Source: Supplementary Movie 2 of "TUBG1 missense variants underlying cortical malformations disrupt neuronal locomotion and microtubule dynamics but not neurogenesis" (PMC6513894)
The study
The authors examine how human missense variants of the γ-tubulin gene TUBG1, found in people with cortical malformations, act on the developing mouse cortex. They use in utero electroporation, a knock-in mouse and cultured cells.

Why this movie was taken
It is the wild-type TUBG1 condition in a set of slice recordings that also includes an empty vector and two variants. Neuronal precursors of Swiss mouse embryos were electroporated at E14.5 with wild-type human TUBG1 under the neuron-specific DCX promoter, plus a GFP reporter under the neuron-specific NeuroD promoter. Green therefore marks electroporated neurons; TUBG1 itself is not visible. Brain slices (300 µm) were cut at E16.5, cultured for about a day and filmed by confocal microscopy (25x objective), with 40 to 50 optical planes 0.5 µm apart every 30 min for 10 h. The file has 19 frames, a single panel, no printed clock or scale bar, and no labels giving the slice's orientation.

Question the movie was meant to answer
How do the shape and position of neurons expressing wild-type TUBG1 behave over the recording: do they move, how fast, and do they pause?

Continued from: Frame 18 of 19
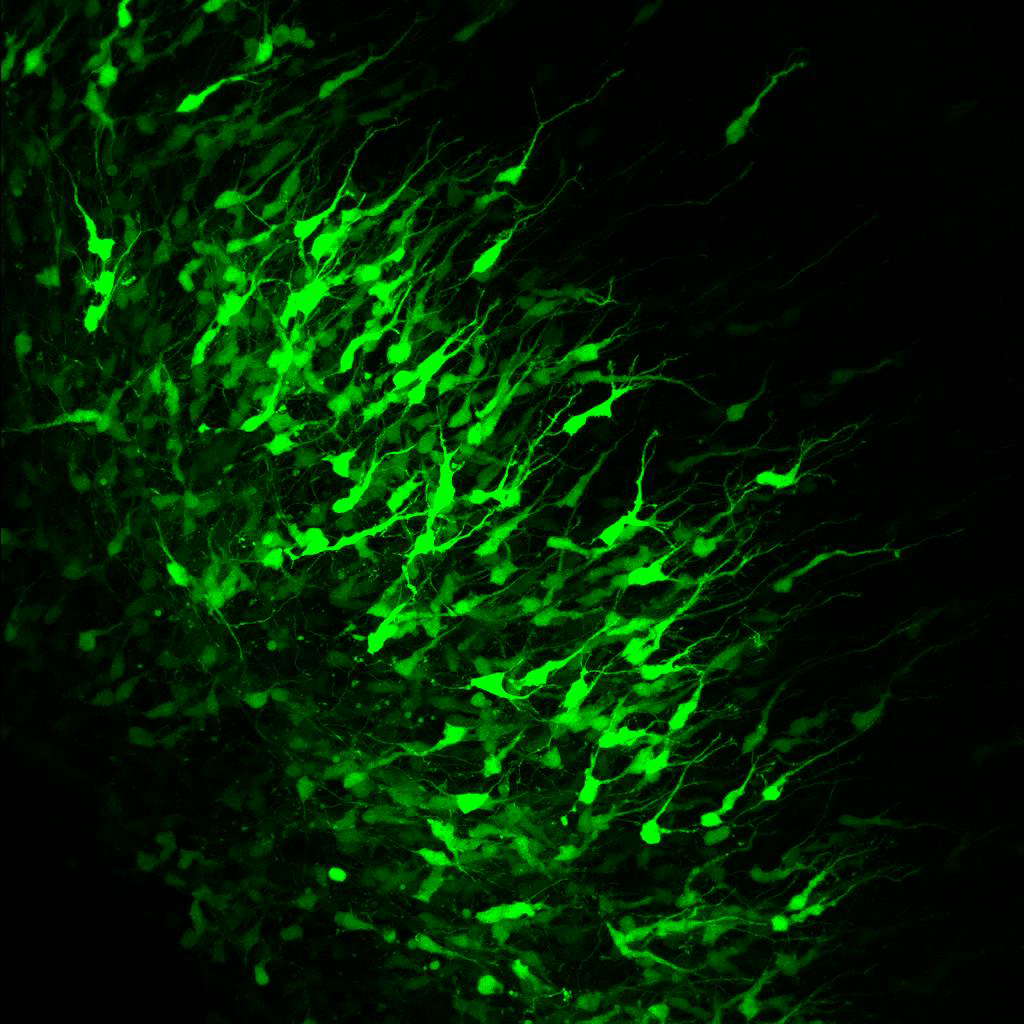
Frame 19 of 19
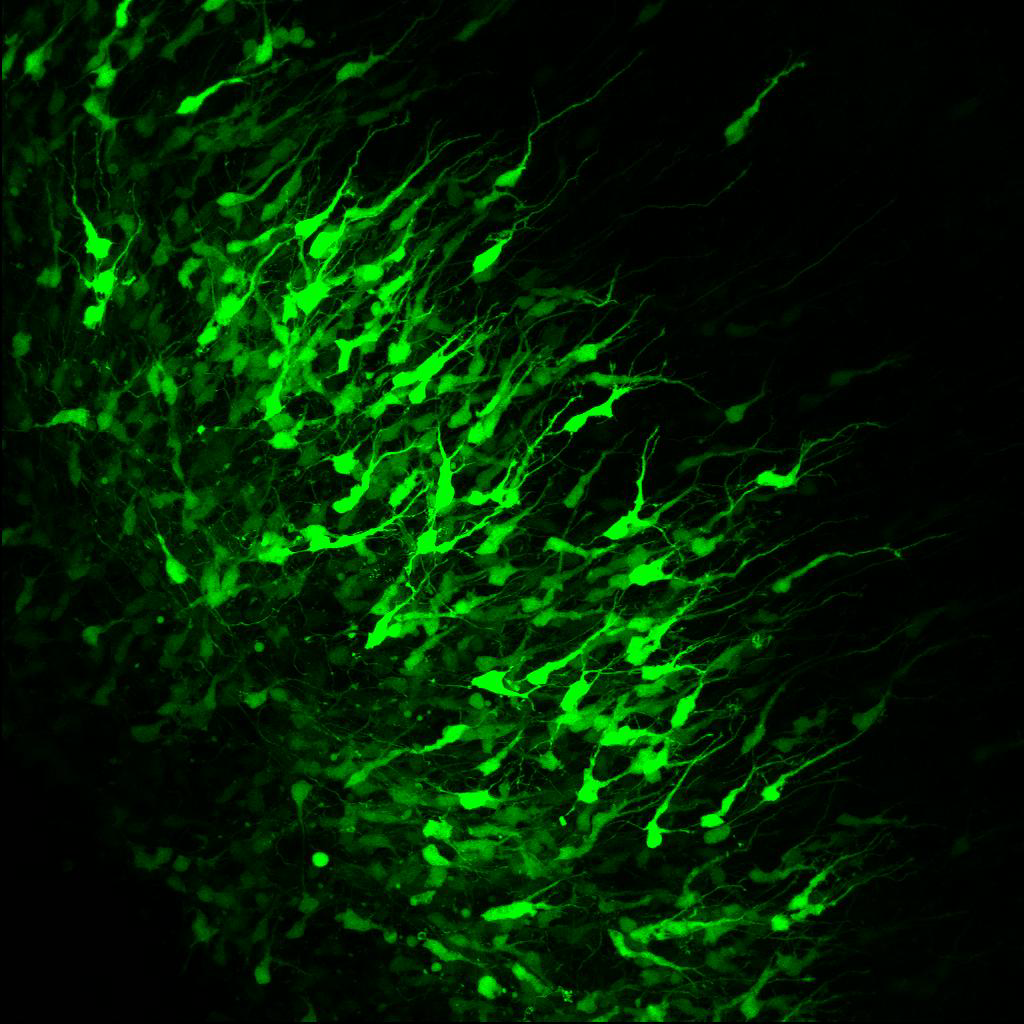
Over the last half hour, migration stays asynchronous: some neurons pull the nucleus forward while others only rebuild their leading processes. Within the crowded band, two stretched neurons draw in their rears and bring their somata pia-ward, one becoming compact behind its process, as expected of the nuclear-pulling stroke. Nearby, another elongated neuron turns blocky and shows a second short branch beside its main process, so it has probably resumed sampling; overlap with a neighbour could also explain this.

The neuron that recently became spindle-shaped pauses, and the triangular one fills out without following its curved process. Ahead, two leading neurons lengthen their tips over stationary somata, while the most advanced one barely changes.

Across the recording, neurons given wild-type TUBG1 do polarise, jump and pause, so the extra protein does not abolish locomotion. Whether speed or pausing is normal requires tracking, a scale and the empty-vector control.

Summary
Newborn cortical neurons sort out their polarity, then travel toward the pia (direction inferred from their shared process orientation). In other studies, the centrosome and microtubules guide the leading process and nucleus, while dynein and actomyosin drive nuclear movement (PMC5532600); none of these is visible here. At the start, many labelled neurons are multipolar in a crowded deep band, with sparser bipolar neurons ahead. From 0.5 to 2 h, deep neurons gather branches into dominant processes while most leading somata stay still. By 3 h, individual somata jump and stop at different times. From 3 to 6 h, some neurons advance over several intervals, others branch around stationary somata, and one, whose long process had formed by 0.5 h, finally moves its soma up it and leaves a beaded tail. From 6 to 8.5 h, a deep neuron that had first drifted sideways thickens one pia-ward branch, loses most others and moves its soma into that process. At 9 h, more neurons in and beyond the outer band carry long, roughly parallel processes, yet the most advanced somata have hardly moved.

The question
Partly answered. Neurons given wild-type TUBG1 do move and pause. A neuron with a forked leading process just ahead of the crowd advances roughly one body length, nearly all between frames 5 and 7, then only creeps through frame 19. A neuron at the outer edge moves nearly two body lengths between frames 7 and 14, then stays still to the end. The beaded-tail neuron holds its soma still until frame 9, moves about two body lengths by frame 14, then nearly stops. Shape changes are clear, from multipolar to bipolar in frames 2–5, 7–10 and 13–18. Absolute speed is not answered: there is no scale bar, crowding makes some identities uncertain, and 30 min sampling can merge several steps or miss short pauses. In the paper's empty-vector recording, some neurons also hold their somata nearly fixed for hours while others advance, so such pauses do not need extra TUBG1; one slice each, in different parts of the cortex, cannot show whether speed or pausing is equal.

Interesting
First, the most advanced neurons shift their somata by at most about half a body length in 9 h, several of them slightly backward, while some tips lengthen and re-branch and neurons behind them advance. They may be waiting in a particular layer, or limited by slice conditions. The pause is clear, its cause is not. Layer markers, a centrosome reporter and longer recordings beside the empty vector would help.

Second, one deep neuron seems to pass through the whole polarity decision. Its soma drifts mainly sideways, tilted away from the pia (frames 3–8), stops and grows opposed processes (8–11), fans its branches pia-ward (12–13), then thickens one and enters it (14–17). Multipolar neurons are known to wander in this way before reorienting their centrosome (PMC4231986). I am confident to frame 15, and less so afterwards because neighbours overlap. Sparse labelling with radial glial and centrosome markers, compared across conditions, could show what triggers the turn.

Third, a moving neuron draws out a beaded tail (frames 11–13) that is still there hours later, and another leaves a small remnant behind (frames 17–19). Rear pieces may detach during contraction, but overlap or debris could mimic this, so confidence is low. Faster imaging with a membrane label and myosin II inhibition would test it.

